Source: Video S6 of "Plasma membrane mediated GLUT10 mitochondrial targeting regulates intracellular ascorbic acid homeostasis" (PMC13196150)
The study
The authors use live imaging and biochemistry in cultured cells to ask where GLUT10, which transports dehydroascorbic acid (oxidised vitamin C), is located, how it moves between compartments, and whether oxidative stress affects this.

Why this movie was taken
To follow GLUT10 and the early endosome protein RAB5 close to the plasma membrane. MOVAS cells (mouse aortic smooth muscle line) co-express GLUT10/GFP (green) and RAB5A/mCherry (magenta); overlap looks white. Imaging is live TIRF, penetration depth set at 100 nm, so only signal near the coverslip-facing membrane is seen. Single merged panel, one frame per 10 s, 240 frames; the printed clock runs from 0:00:00 to 0:39:50. According to the legend, the first 15 min are untreated, then 50 µM H2O2 is added (about frame 90) and recording continues for 25 min; the general methods give 10 min before and after, which does not fit the clock. Printed scale bar 5 µm (legend says 15 µm).

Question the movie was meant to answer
Do the GLUT10 and RAB5A signals near the plasma membrane, or their overlap, change after H2O2 is added, and if so when and how?

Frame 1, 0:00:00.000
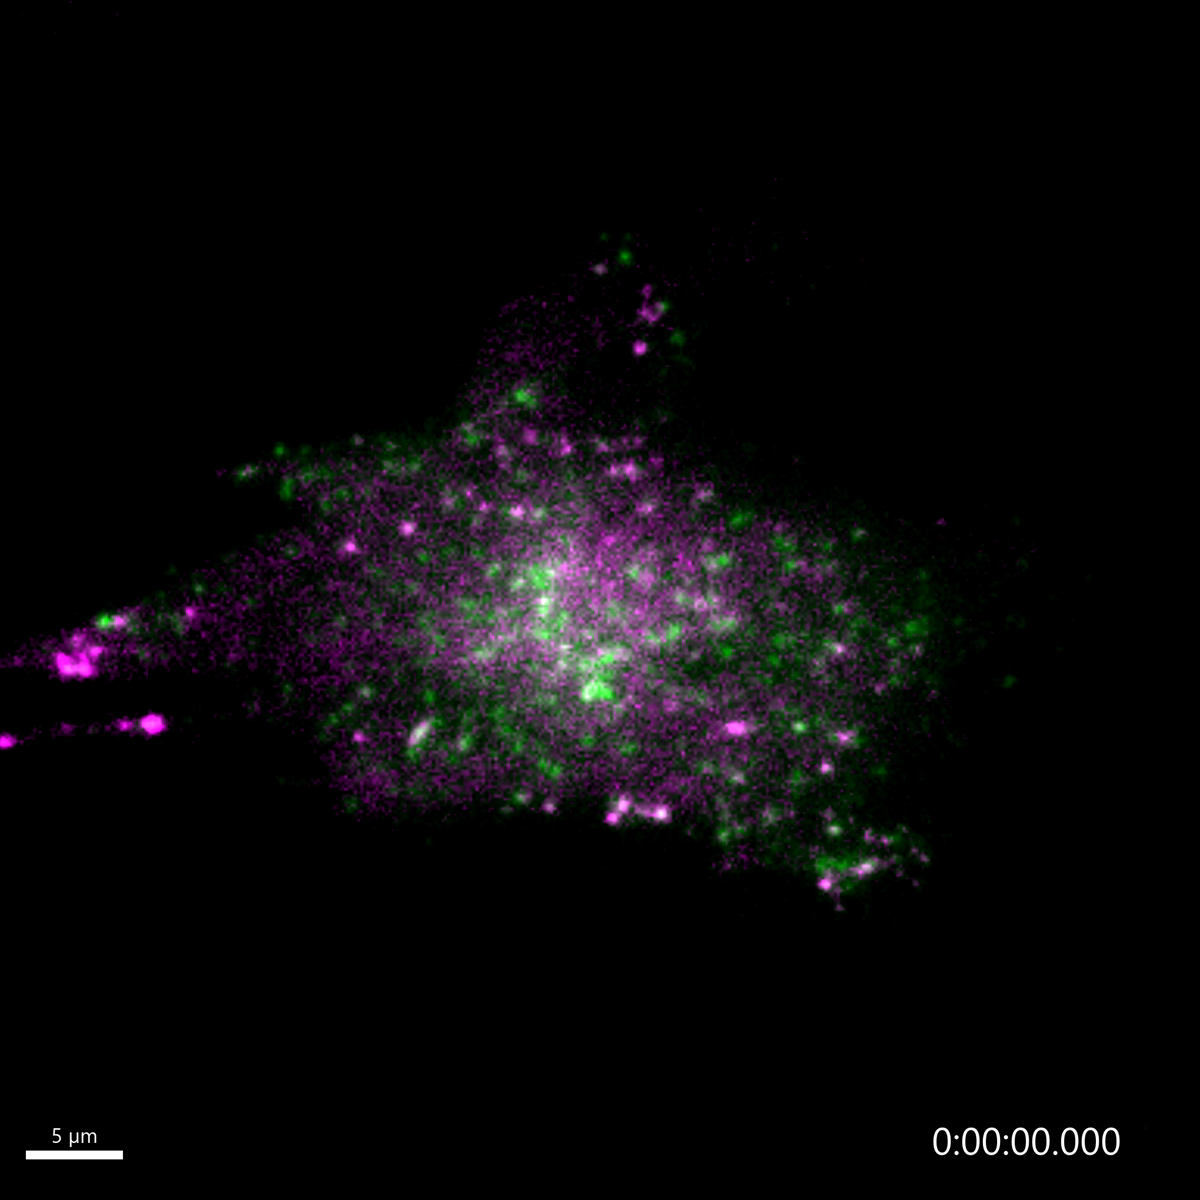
This smooth muscle cell keeps GLUT10 largely in membrane carriers rather than spread evenly over its surface: within the thin layer above the coverslip, the transporter appears as many separate puncta, with brighter clusters under the cell centre. GLUT10 carries dehydroascorbic acid, which cells reduce back to vitamin C, so where it sits decides which compartment gains this antioxidant supply. RAB5A is a small GTPase that, when GTP-bound, sits on early endosomes and recruits the machinery that tethers and fuses incoming endocytic vesicles; its GDP-bound form can be extracted into the cytosol.

Before any H2O2, RAB5A marks discrete endosomes over a diffuse haze, probably a cytosolic pool enlarged by overexpression. The two proteins overlap only partly. Some structures carry both, including an elongated one near the lower margin and several in the central cluster, so some GLUT10 already lies in or beside early endosomes. Many GLUT10 puncta lack obvious RAB5A and could be secretory, recycling or other carriers, while the brightest RAB5A endosomes, in the thin processes, hold little GLUT10. Coincidence in the crowded centre may be mere proximity.

The peroxide will test whether oxidative stress shifts this balance; one frame cannot show whether carriers are arriving, leaving or fusing.

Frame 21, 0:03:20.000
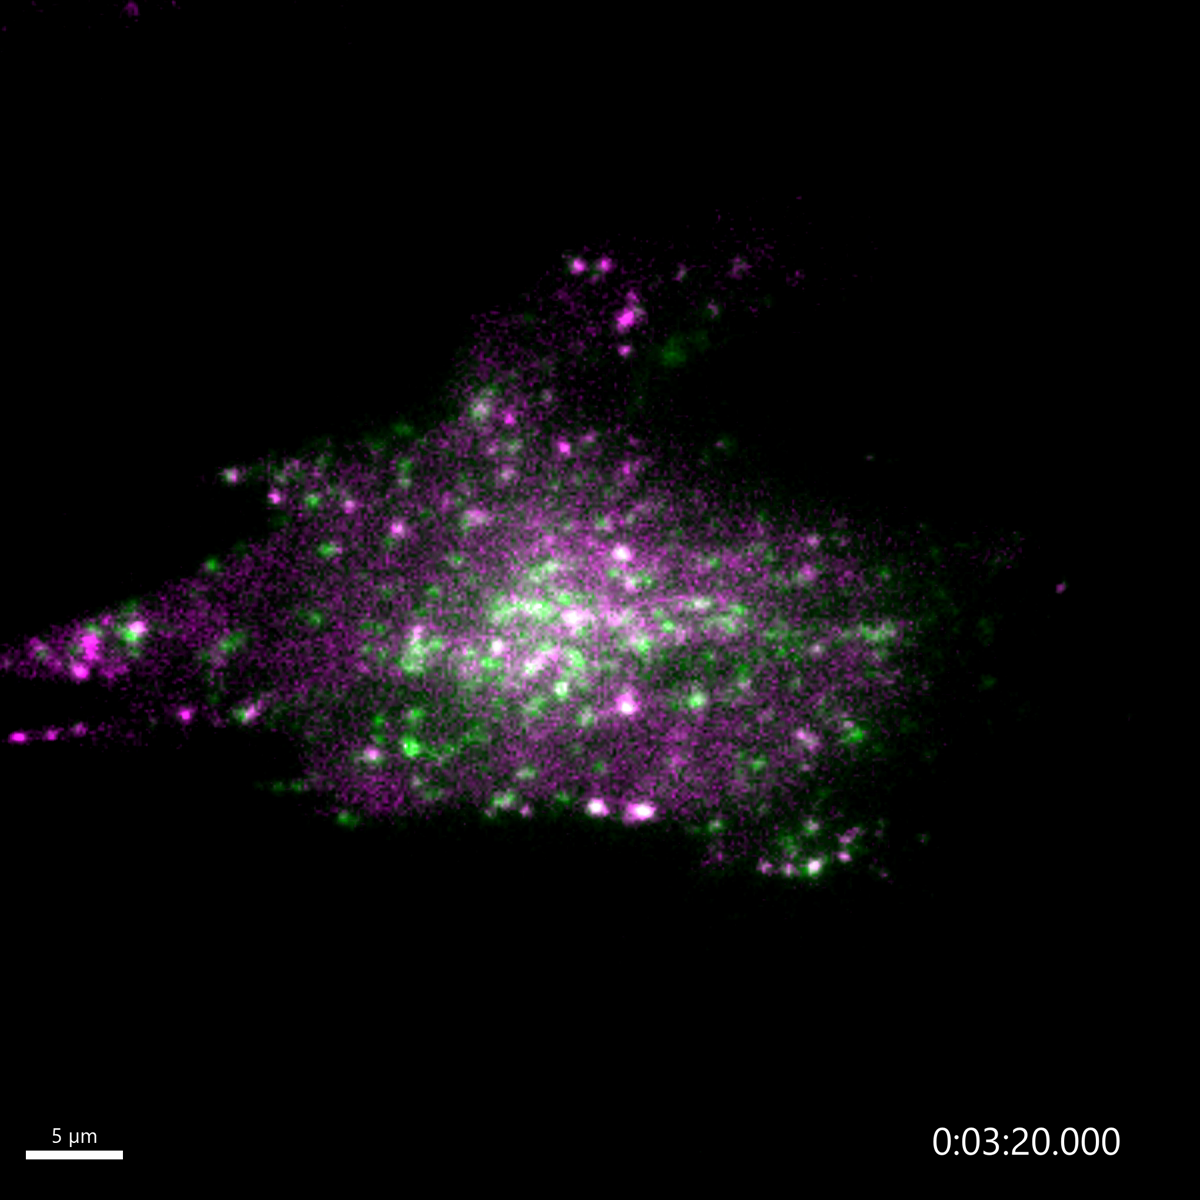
Without any peroxide, the cell is already remodelling its GLUT10 and RAB5A carriers near the membrane. Most small puncta cannot be matched across these minutes, as expected if carriers move along the cortex, enter and leave the thin TIRF layer, or fuse. Under the centre, mixed GLUT10 and RAB5A signal becomes stronger within the first two minutes, and GLUT10 puncta then line up in rows running out along the cell body. Such rows suggest movement along microtubules or confinement between stress fibres, though neither is labelled.

Some endosomes are steadier: the RAB5A-rich pair at the lower margin persists and now looks whiter, so it probably holds or touches more GLUT10. By contrast, the large RAB5A cluster in the thicker process shrinks late in the interval, with GLUT10-bearing spots beside it, while overlap at the lower corner brightens and then fades.

Overlap therefore fluctuates in untreated cells, and a modest central rise after H2O2 would not by itself show a stress response.

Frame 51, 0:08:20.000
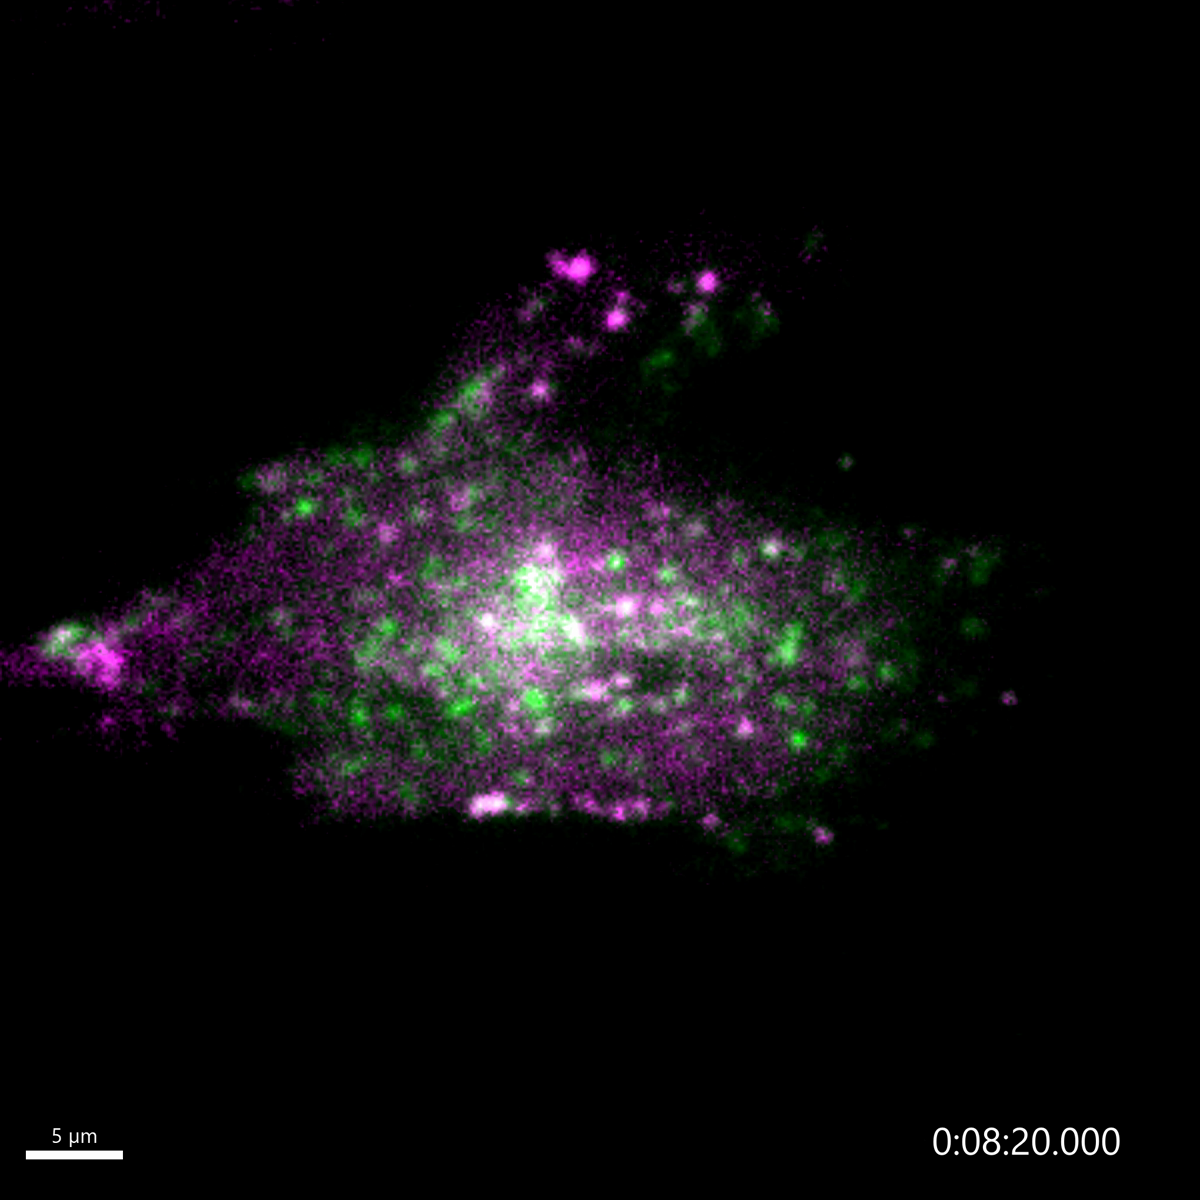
Still untreated, the cell keeps redistributing its endosomes, and some RAB5A structures now gather into larger groups. The RAB5A pair in the upper process draws together into one clump with little GLUT10; RAB5A promotes early endosome tethering and fusion, so this may be fusion, but TIRF cannot separate it from close packing. In the thicker process RAB5A regathers after its earlier shrinkage, with GLUT10 mostly beside it rather than coincident.

Along the lower margin, the original pair loses its white overlap while another elongated, doubly labelled structure builds up farther along the edge. The thin process loses its RAB5A spots and the lower corner keeps only about a quarter of its GLUT10 signal and less of its RAB5A, probably as both retract or lift from the coverslip.

Under the centre, the GLUT10 rows give way to a compact mixed cluster by about 5:50, which persists. Individual puncta look softer by 8:20, so slight defocus could inflate its apparent overlap. The pre-peroxide baseline is therefore not stationary.

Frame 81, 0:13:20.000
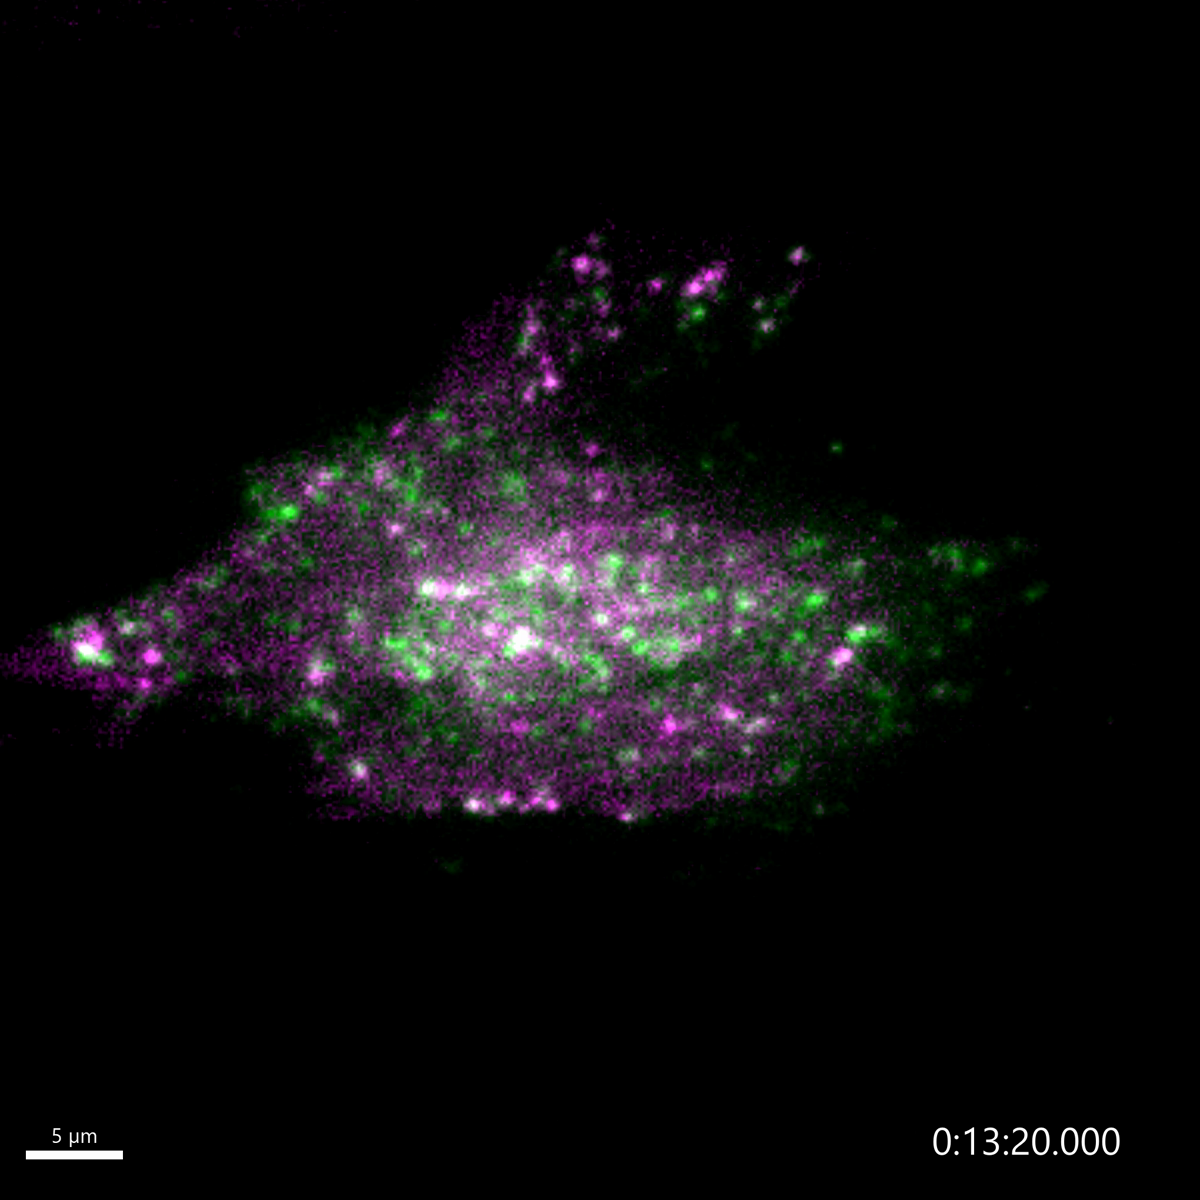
Still before peroxide by the legend's timing, the cell now disperses the endosome groups it had gathered. The RAB5A clump in the upper process gives way to several small puncta from about 11:40, and the doubly labelled structure on the lower margin becomes a row of separate spots by 13:20. This favours tethered or closely packed endosomes over complete fusion, the possibility raised earlier, though fission could look the same. Sharper focus may exaggerate the separation.

Under the centre, the compact mixed cluster is strongest near 9:10, then yields unevenly to a broader field of discrete carriers, some GLUT10-rich and some doubly labelled. Motors probably spread them along the cortex, while others leave the TIRF layer. In the thicker process, RAB5A also separates into spots, and a strongly doubly labelled one stands out at 13:20.

Overlap thus shifts from place to place without a clear cell-wide trend, so H2O2 must produce something more sustained to stand out.

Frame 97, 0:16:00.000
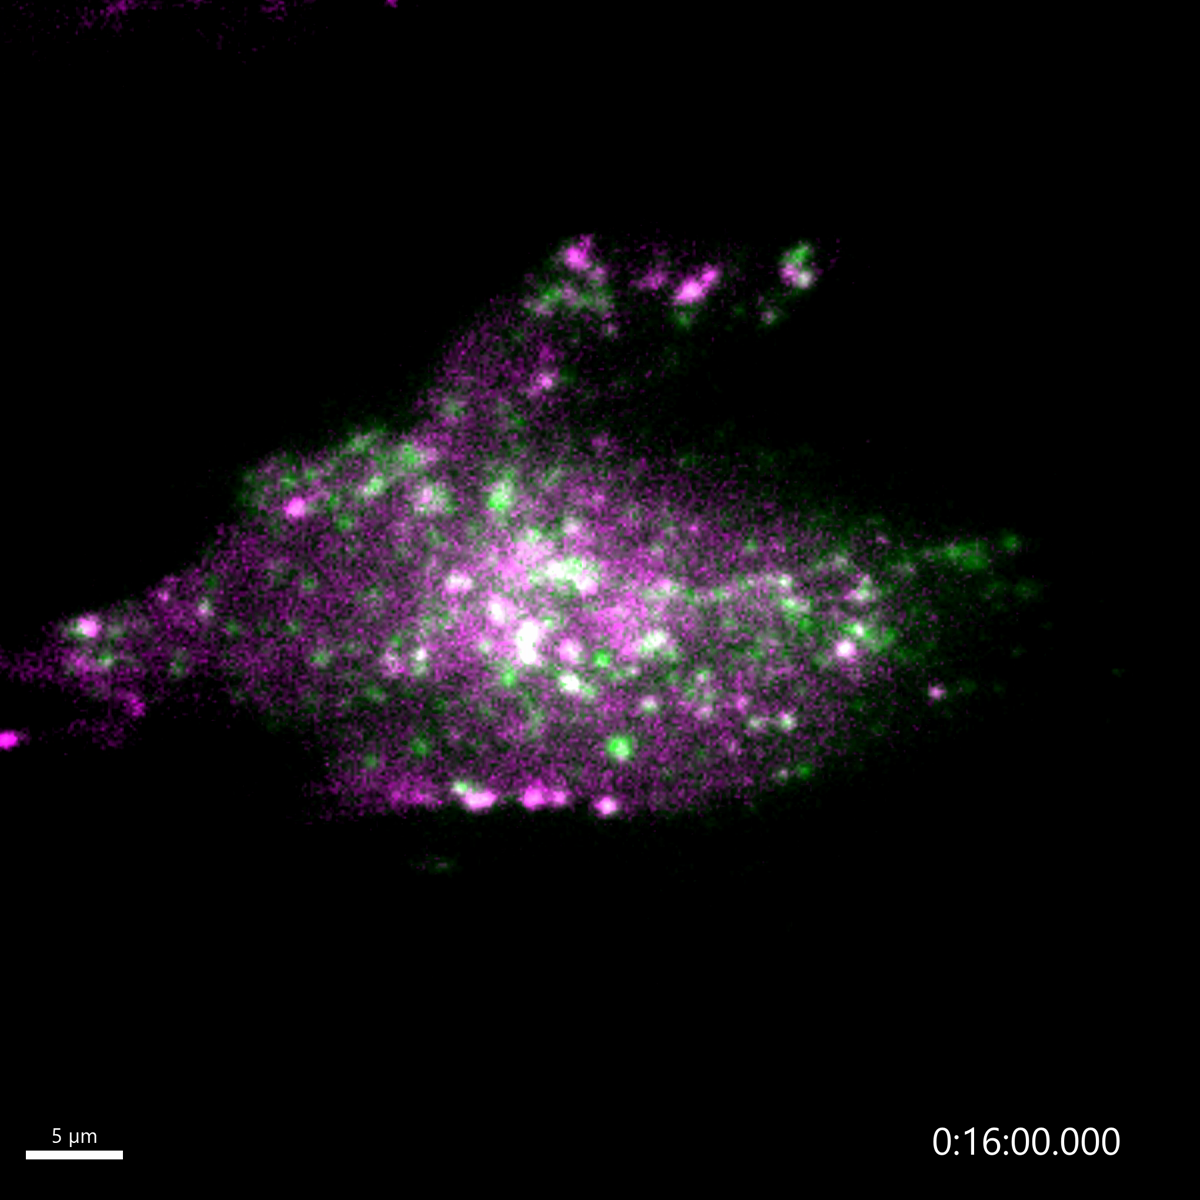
The cell's coverslip-facing layer brightens around the time peroxide should reach it, and GLUT10 and RAB5A stand out together in fewer, larger structures under its centre. Up to 14:40 the carriers still shuffle as in the baseline, with one central doubly labelled spot dimming and recovering. By 15:10 two strong mixed clusters stand out, and by 16:00 several compact bodies carry both proteins, while many small GLUT10-only puncta can no longer be resolved.

RAB5A leads: its haze steps up from about 15:00 across the whole cell, by about a quarter under the centre at 16:00, against about 15% for GLUT10. In other work, oxidative stress acts through p38 to make GDI capture RAB5, raising fluid endocytosis (PMC2043495), which could enlarge a soluble RAB5A pool here, but that is a guess.

Overlap in the thicker process weakens, and about a third of central GLUT10 spots have a RAB5A spot beside them, as before. RAB5A also rises in neighbouring cells and spots broaden everywhere, so a shared response, or a change of focus or evanescent depth on adding liquid, could contribute.

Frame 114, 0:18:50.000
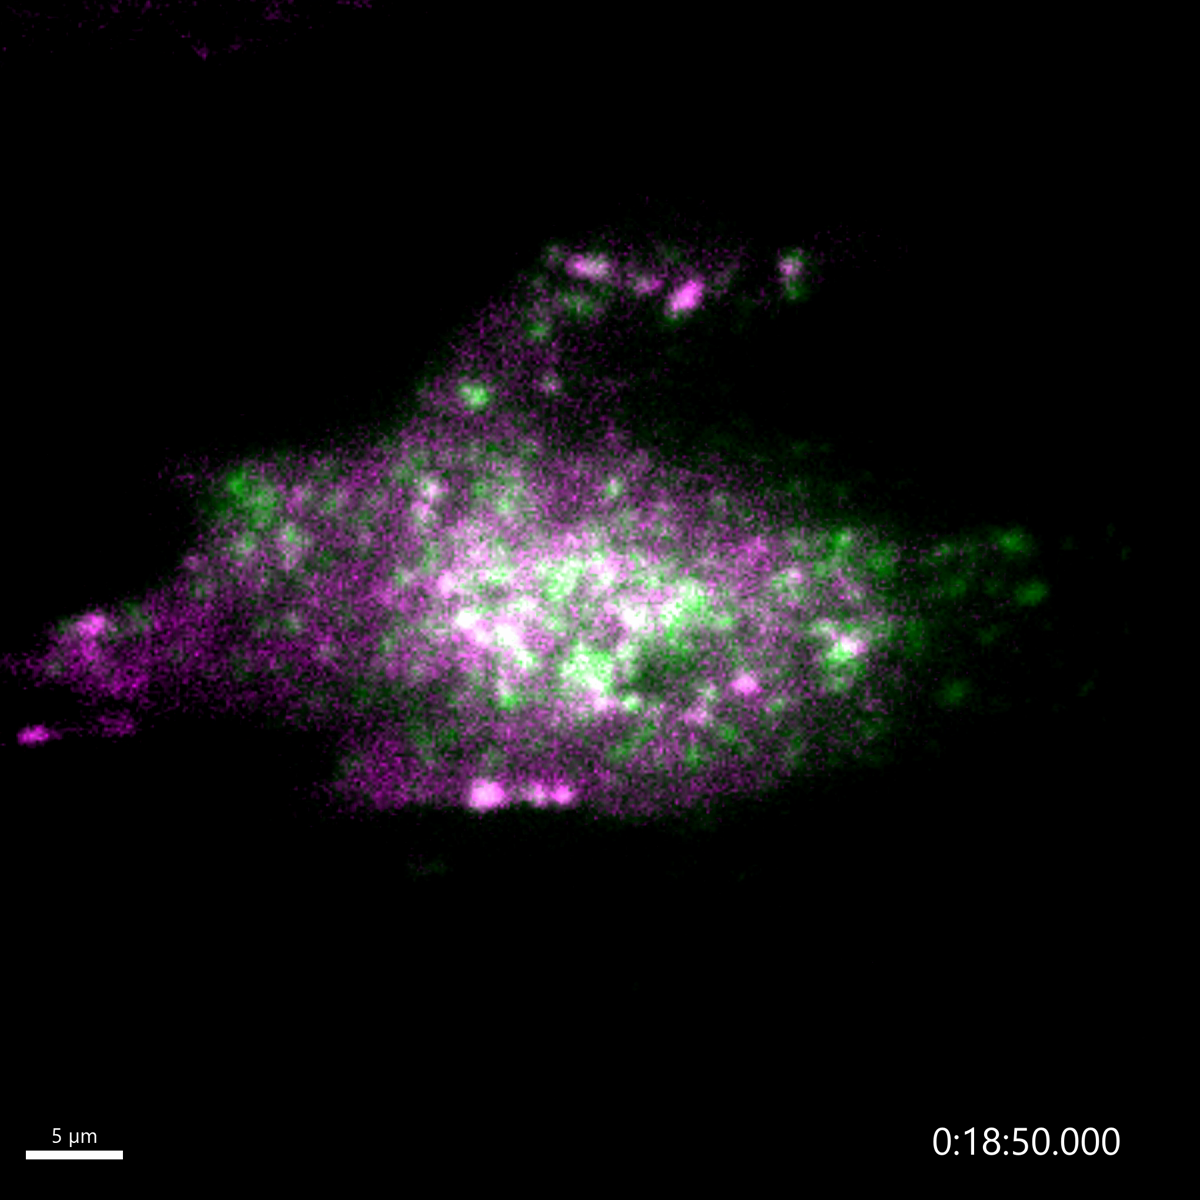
Nearly four minutes after the legend's peroxide time, the cell shows still more GLUT10 and RAB5A under its centre, now about 50% and 35% above the levels just before. GLUT10 follows more slowly than RAB5A, whose rise was largely over by 16:30. One doubly labelled body stays recognisable from 16:00 to about 17:50 while mixed clusters build around it; by 18:50 they blend into a broad field where single carriers are hard to resolve. Continued delivery toward the ventral cortex could do this, but no individual fusion is visible.

The white field grows mainly because both signals become brighter and blurrier: RAB5A spots lie beside about a quarter of central GLUT10 spots, no more than in the baseline. GLUT10 thins out in the thicker process while RAB5A haze stays there. RAB5A endosomes in the upper process and two groups on the lower margin persist, and the far tip keeps GLUT10 spots with little RAB5A.

The neighbours' RAB5A dips from its first rise but remains several-fold above its earlier level, so a shared response or an optical change still stands. Settling of the ventral membrane could add to it.

